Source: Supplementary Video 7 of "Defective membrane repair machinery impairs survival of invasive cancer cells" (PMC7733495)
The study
The authors use MDA-MB-231 cells, an invasive human breast tumour line, and lower annexins A5 and A6 (AnxA5, AnxA6; calcium-dependent membrane-binding proteins) with lentiviral shRNAs. They follow the cells on different coatings and test membrane repair after injury.

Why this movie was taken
It is the substrate control for a matching film of the same cells on collagen I fibrils. Here, cells carrying shRNAs against both AnxA5 and AnxA6 are on gelatin, which is denatured collagen I. Single-panel phase-contrast video-microscopy, with no fluorescent marker. The dishes used have a square-patterned coverslip with an alphanumerical code in each square, used to locate cells; these lines and characters are not cells. Most such films in the study used one image per minute for 2 h, but the interval for this file is not stated and no clock is printed. Playback is 10 fps. The listed field width is 150 µm, which looks too small for this view, so treat the scale as uncertain.

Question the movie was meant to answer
How do cells depleted of both annexins move, and what shapes do they take over time, on gelatin?

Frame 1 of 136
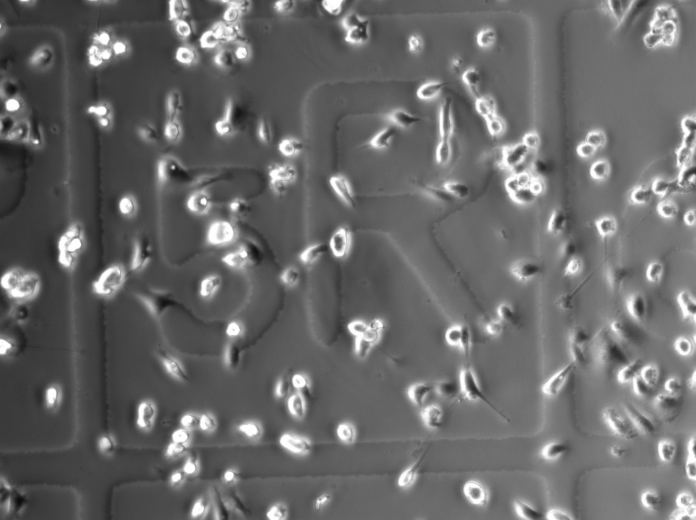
These are MDA-MB-231 cells, a mesenchymal-like breast tumour line that migrates mostly as single cells: actin pushes out a leading protrusion, integrins grip the substrate, and actomyosin pulls the rear along. AnxA5 and AnxA6, both depleted here, normally bind negatively charged phospholipids when calcium rises, as it does where the plasma membrane tears, and help reseal it; in other cells AnxA6 supplies a constricting force that helps pull wound edges together [PMC5696365]. Gelatin is collagen I that has lost its triple helix and fibrils. It still supports adhesion, because unfolding frees RGD sites that α5β1 and αVβ3 integrins bind [PMC5007264] and probably also through adsorbed serum fibronectin, but it gives cells no stiff fibres to pull on. The control therefore asks whether cells depleted of both annexins still move and hold normal shapes where fibrils impose no mechanical load.

The population starts mixed and only partly spread. Many cells are rounded, thick enough to refract strongly in phase contrast, and sit singly or in small grape-like clusters, so they are weakly attached, still spreading, dividing or unhealthy. Others are spindle- or teardrop-shaped, and a few carry long thin processes, including one below the R that tapers to a fine extension, which shows front–rear or bipolar polarity. A few granular, irregular clumps may be dying cells. One frame cannot separate these possibilities or show who is moving.

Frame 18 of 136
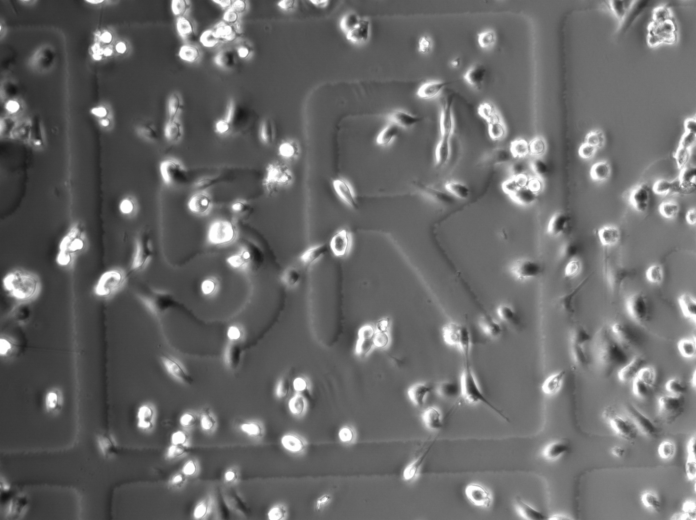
Over this interval the cells mainly remodel their shape and travel little: most bodies, including the spindle cells around the R, stay within about a cell length of where they began. Actomyosin contraction with loss of adhesion probably explains several elongated cells shortening. The left cell of the pair inside the R pulls in its tail, and several others round up and refract more strongly. Rounding could also be entry into mitosis, but no division is visible yet.

Other cells hold on through processes they already had. The tailed cell below the R's square keeps a thin process running toward the long spindle cell, while its body becomes more compact and creeps about a third of a cell width along it, so this depleted cell stays polarised.

The round cell beside that spindle cell changes from a smooth outline to a rough, lumpy one. Between the R's bowl and the grid line, a rough, elongated body rounds up against its round neighbour within a few frames but keeps a knobbly edge. This suggests blebbing, where membrane lifts off the cortex under pressure. It may precede death, but phase contrast cannot show whether the membrane has ruptured.

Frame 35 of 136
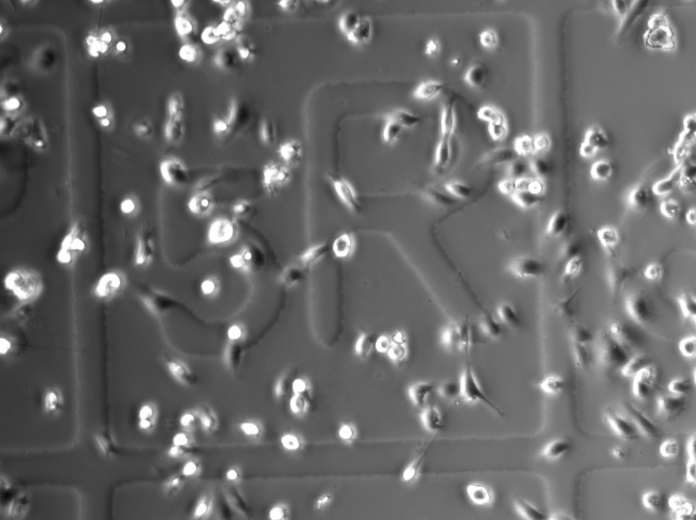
The cells keep rearranging locally with little net travel, so adhesion and contractility are being retuned without sustained migration. The cluster between the R's legs loosens: its left cell gradually separates from the three rounded cells, consistent with the weak cell–cell adhesion known for this line. Inside the R, the left cell of the pair instead shifts up against its neighbour.

Protrusion and retraction run side by side. The spindle cell on the R's stem draws out a thin upper process, and the bright cell above the large tailed cell becomes less refractile, probably by flattening. Meanwhile, the tailed cell's lower-right process shortens slightly, and a teardrop cell right of the R's square rounds up.

The smooth round cell above the granular cell near the 5 becomes lumpy too, in the first part of the interval, and stays so. This suggests blebbing, perhaps early death, but with no control-shRNA cells here it cannot be attributed to annexin loss or membrane tearing.

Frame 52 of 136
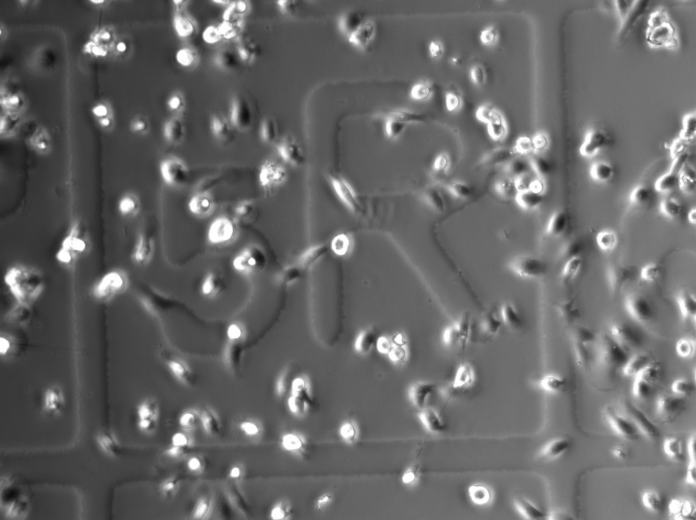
Contractile recoil dominates this interval, in abrupt steps. The long spindle inside the R, which carries two swellings, keeps its form for most of the interval, then within a single frame near its end becomes two compact cells at its opposite ends. Probably two cells joined end to end had been pulling against each other until their link failed and each snapped back to its outer anchor. They could be sisters finishing abscission, but no mitosis was seen there.

The large tailed cell below the R's right leg also collapses within about two frames, around mid-interval. It retracts its lower process and becomes short and refractile while a thin upper strand still holds, so only some of its adhesions fail. Actomyosin tension overcoming weak adhesion would explain this. The teardrop cell beneath it, outside the R's square, has lost most of its long thread too.

The lumpy cell above the granular cell near the 5 becomes smoother and more elongated, weakening my early-death reading: its blebbing looks reversible, as when the cortex reattaches. Most other cells hardly travel.

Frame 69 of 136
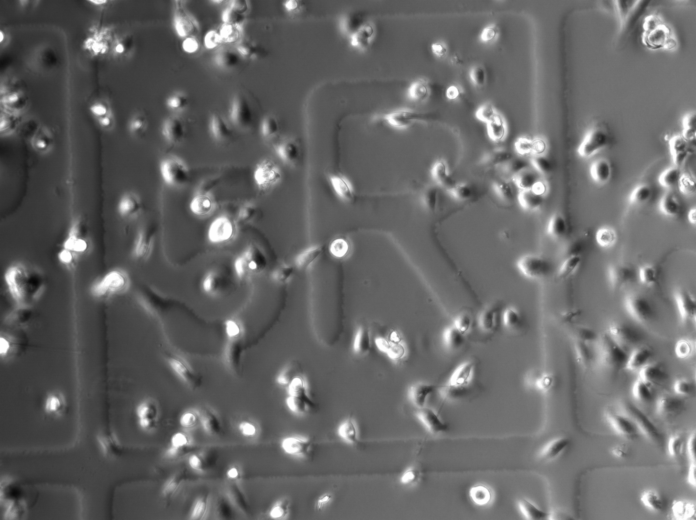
The cells keep alternating between slow extension and abrupt contractile release, with little net travel. The spindle on the R's stem stays long until past mid-interval, then within about one frame loses its lower end while its upper end holds, and remains short. Its lower adhesions probably gave way under actomyosin tension, a second example of the earlier recoil.

Recoil does not end protrusion. The upper-left cell inside the R reshapes from a teardrop into a flatter spindle with a process at each end, and a cell at the bowl's right side lengthens toward its neighbour. The refractile cell below the R's right leg also stretches into a broader spindle. These cells can therefore rebuild polarity and adhesion on gelatin with both annexins depleted.

A round cell inside the 5's bowl steadily loses refractility, probably by flattening, while an oval cell near the R's upper right rounds up. The ring-like cell on the R's stem stays round without dividing, so mitosis remains unproven. The granular cell near the 5 shows no recovery.

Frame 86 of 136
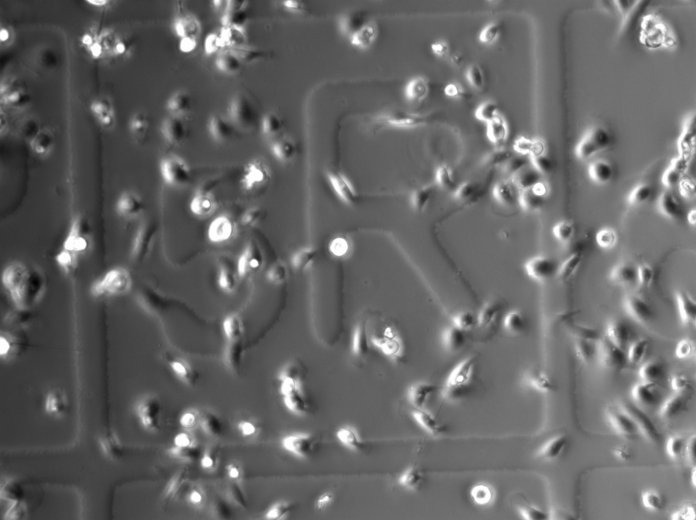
Spreading gains ground this interval, as many cells flatten and probably strengthen their grip on gelatin. The upper-left cell inside the R thins into a longer, flatter, less refractile spindle, and the cell near the R's stem narrows and lengthens too. The bright cell at the base of the 5 steadily loses refractility, and a thin, broad margin appears around the cluster between the R's legs, probably a lamellipodium driven by branched actin. So flat protrusions as well as thin processes still form with both annexins depleted.

Contraction continues elsewhere. Beneath the 5, at the lower grid lines, one cell shortens within a single frame and its elongated neighbour rounds into a bright ball over the next few, so abrupt release persists in less settled cells. The spindle below the 5 also shortens and turns bright. Travel stays short, as when the cell inside the 5's bowl narrows and edges toward its neighbour.

The granular cell by the 5 becomes more compact and lobed, consistent with continued blebbing or dying, though membrane rupture cannot be seen. The ring-like cell on the R's stem brightens but still does not divide, so mitosis remains unproven.

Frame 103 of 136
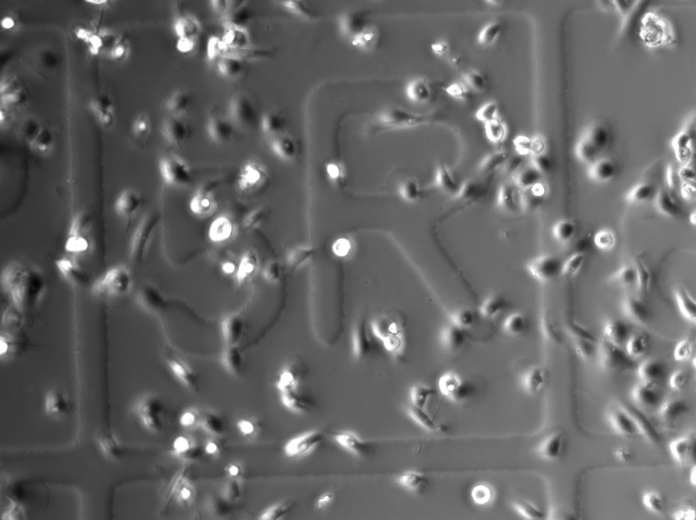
Abrupt contractile release reaches cells that had just spread, so the firmer grip seen in the last interval was temporary for several of them. The narrow spindle on the R's stem holds its length at first, then within about one frame loses its lower end and becomes a compact, refractile body near its upper anchor. This probably repeats its earlier recoil: it re-extends until actomyosin tension again exceeds adhesion. One frame later, the broad spindle below the R's right leg also rounds up quickly, with a thin strand still running toward the neighbouring pair, probably a retraction fibre or tether. Inside the 5's bowl, two neighbours round up in succession; early mitosis remains possible, but neither divides.

Elsewhere, extension continues. The bright sphere at the R's upper right becomes angular as it spreads, the spindle below the 5 lengthens again, and the two cells along the lower grid line stretch toward each other. Depleted cells thus keep cycling between shapes with little travel. The ring-like cell stays round and undivided.

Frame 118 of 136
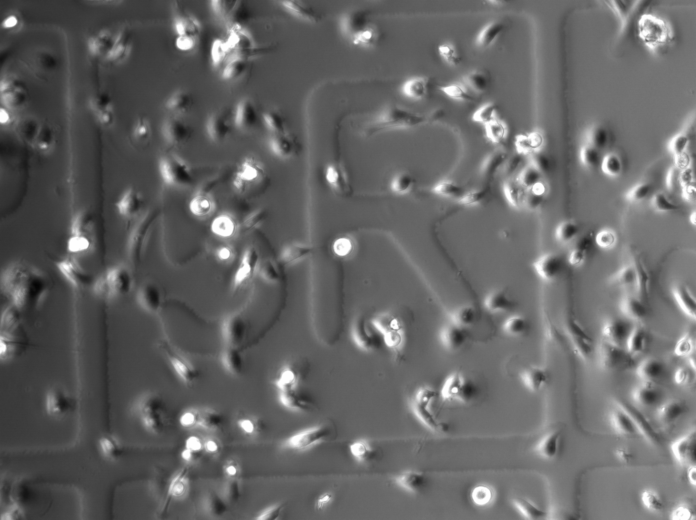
Adhesion fails completely in one place: after mid-interval is reached only loosely, a lobed, refractile clump in the square's corner above and left of the 5 suddenly lifts off and drifts out of view within a few frames, leaving flatter cells behind. Rounded bodies here are therefore held weakly, and some may already be dying, though nothing reports viability.

Attached cells continue to stretch, recoil and rebuild. The right-hand cell on the lower grid line, which had stretched toward its neighbour, draws in that end and becomes compact around mid-interval, probably as actomyosin tension beats weak adhesion. Meanwhile the spindle on the R's stem, just recoiled, lengthens downward again, so recoil has not disabled its protrusion machinery.

Inside the 5's bowl, one cell that had rounded gradually draws out into a tapered spindle without dividing, so its rounding was probably contractile rather than mitotic. Its round neighbour moves almost a cell width toward the bright oval cell above, which becomes rounder.

Below the 5, one bright sphere puts out a short tail beneath it, then abruptly becomes two unequal bodies late on. Division is possible, but recoil of a partly hidden neighbour fits at least as well. The narrow cell beside the cluster between the R's legs curves back against it, showing that the separation was reversible.

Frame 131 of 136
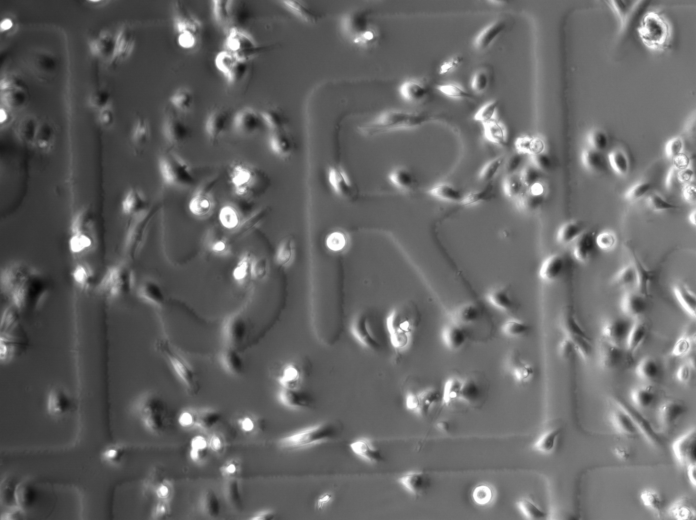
Abrupt contractile release dominates again, now in several cells one after another. The cell below the 5 with a long straight thread loses it almost at once. The teardrop cell reaching from the 5's bowl toward the R keeps its process until past mid-interval, then within about two frames becomes a compact oval. Over the same few frames the ring-like cell at the process's tip shifts nearly half a cell width toward it, so the teardrop was probably tethered to this cell and dragged it: contractile force passes between neighbours. The teardrop's neighbour in the bowl rounds up soon after. At almost the same time, the curved cell beside the pair below the R's right leg collapses toward its upper end, leaving faint strands, probably retraction fibres, where it had been attached. Tension outpulling weak adhesions still explains this best, although death-related shrinkage could look similar in single cells.

Extension persists: the upper-left spindle inside the R stays long, and the long left-hand cell on the lower grid line stretches further. Between the R's legs, the narrow cell parts from the cluster again late on, supporting a loose, reversible contact. The ring-like cell remains round and undivided; such prolonged rounding could be mitotic delay or failure to spread.

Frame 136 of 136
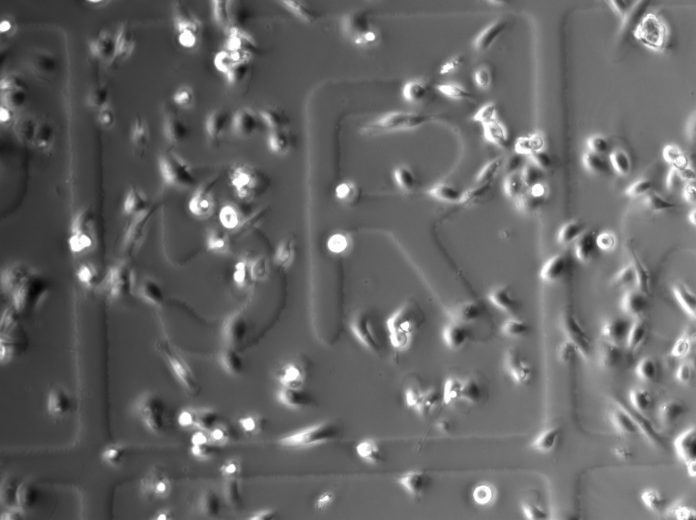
The depleted cells end the film still cycling between pulling and letting go. The spindle on the R's stem holds its length briefly, then within about one frame becomes a compact, refractile body. This time it loses its upper end and gathers toward its lower one, the reverse of its earlier recoils, so neither end is a permanent anchor; probably whichever adhesions are weaker yield to actomyosin tension. On the lower grid line, the right-hand cell rounds up again late on, while its long neighbour and the upper-left spindle inside the R stay stretched.

The ring-like cell turns slightly more uniformly bright but remains undivided to the end, so mitosis is still unproven.

Over the whole movie, cells depleted of both annexins still polarise, extend and recover from recoil on gelatin, with little net travel for most. One clear exception is the round cell from the 5's bowl, which ends more than two cell widths from its start, beneath the bright oval cell; crawling or being pulled would both fit. Without control-shRNA cells here, neither the poor travel nor the frequent rounding can be assigned to annexin loss.

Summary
MDA-MB-231 cells move when actin-driven protrusion, adhesion and actomyosin contraction work in sequence. Here, cells depleted of AnxA5 and AnxA6 ran these steps, but mostly in place. They began as a mix of rounded cells, clusters and spindle or tailed cells (frame 1), then remodelled with little travel (to frame 35). Several recoiled abruptly by frame 69: the two-swelling spindle inside the R became two compact cells in one frame (50–51), and the large tailed cell collapsed (44–46). Cells also flattened gradually: the strongly refractile share of the field fell from about 3.9% to 2.4% between frames 19 and 109, with the grid still in focus. Around frames 69–86 the upper-left cell inside the R became a long, flat spindle. Recoil struck again in frames 86–103 and 118–136, while other cells re-extended, and one refractile clump detached and drifted away (109–112). Tension exceeding adhesion probably explains the collapses, though forces were not measured. Some cells stayed granular or round, and no division was confirmed. At one image per minute, which is not stated for this file, the film would span about 135 min.

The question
The movie answers this partly. On gelatin, doubly depleted cells move mainly by changing shape: about four in five of the bodies that could be followed automatically ended within one round-cell width of their start, a count that favours slow cells. A round cell from the 5's bowl travelled more than two widths. Cells are round, oval, teardrop-shaped or spindle-shaped, and they interconvert: slow extension alternates with fast shortening. Compare the upper-left cell inside the R at frames 35, 86 and 136, and the stem spindle at frames 86, 103, 131 and 136. Polarity and spreading therefore persist without high AnxA5 and AnxA6. The study's film of MDA-MB-231 cells without collagen I also shows round cells and short travel, with more wide, flat lamellae, but its field and magnification differ. This film includes no control-shRNA cells, collagen fibrils, stated interval or secure scale, so it cannot give speeds, assign behaviour to annexin loss or show membrane rupture.

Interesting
1. The stem spindle recoiled repeatedly, losing its lower end twice (frames 62–63, 94–95) and its upper end once (132–134). The weaker adhesion may change with each cycle. The recoils are clear but the cause is a guess; paxillin imaging with traction force microscopy or mild blebbistatin would test it.

2. A lumpy cell near the 5 regained a smooth outline by frame 52, while its granular neighbour stayed lumpy to the end and shifted steadily by about two cell widths. Blebbing may be reversible in one cell and terminal in the other. I am moderately sure of the shapes, much less of their meaning. Propidium iodide, a caspase reporter and a calcium sensor, with control shRNA, could separate these fates.

3. The ring-like cell on the R's stem, and another to the right of the R's square that had a tail at frame 1, stay round through frames 86–136 without dividing. This could be mitotic delay, failed spreading or ill health. The stem cell was also drawn nearly half a width toward a recoiling teardrop cell (frames 123–127), so it was probably tethered to it. The rounding and shift are clear, their causes unknown; H2B and membrane imaging over a longer recording would help.

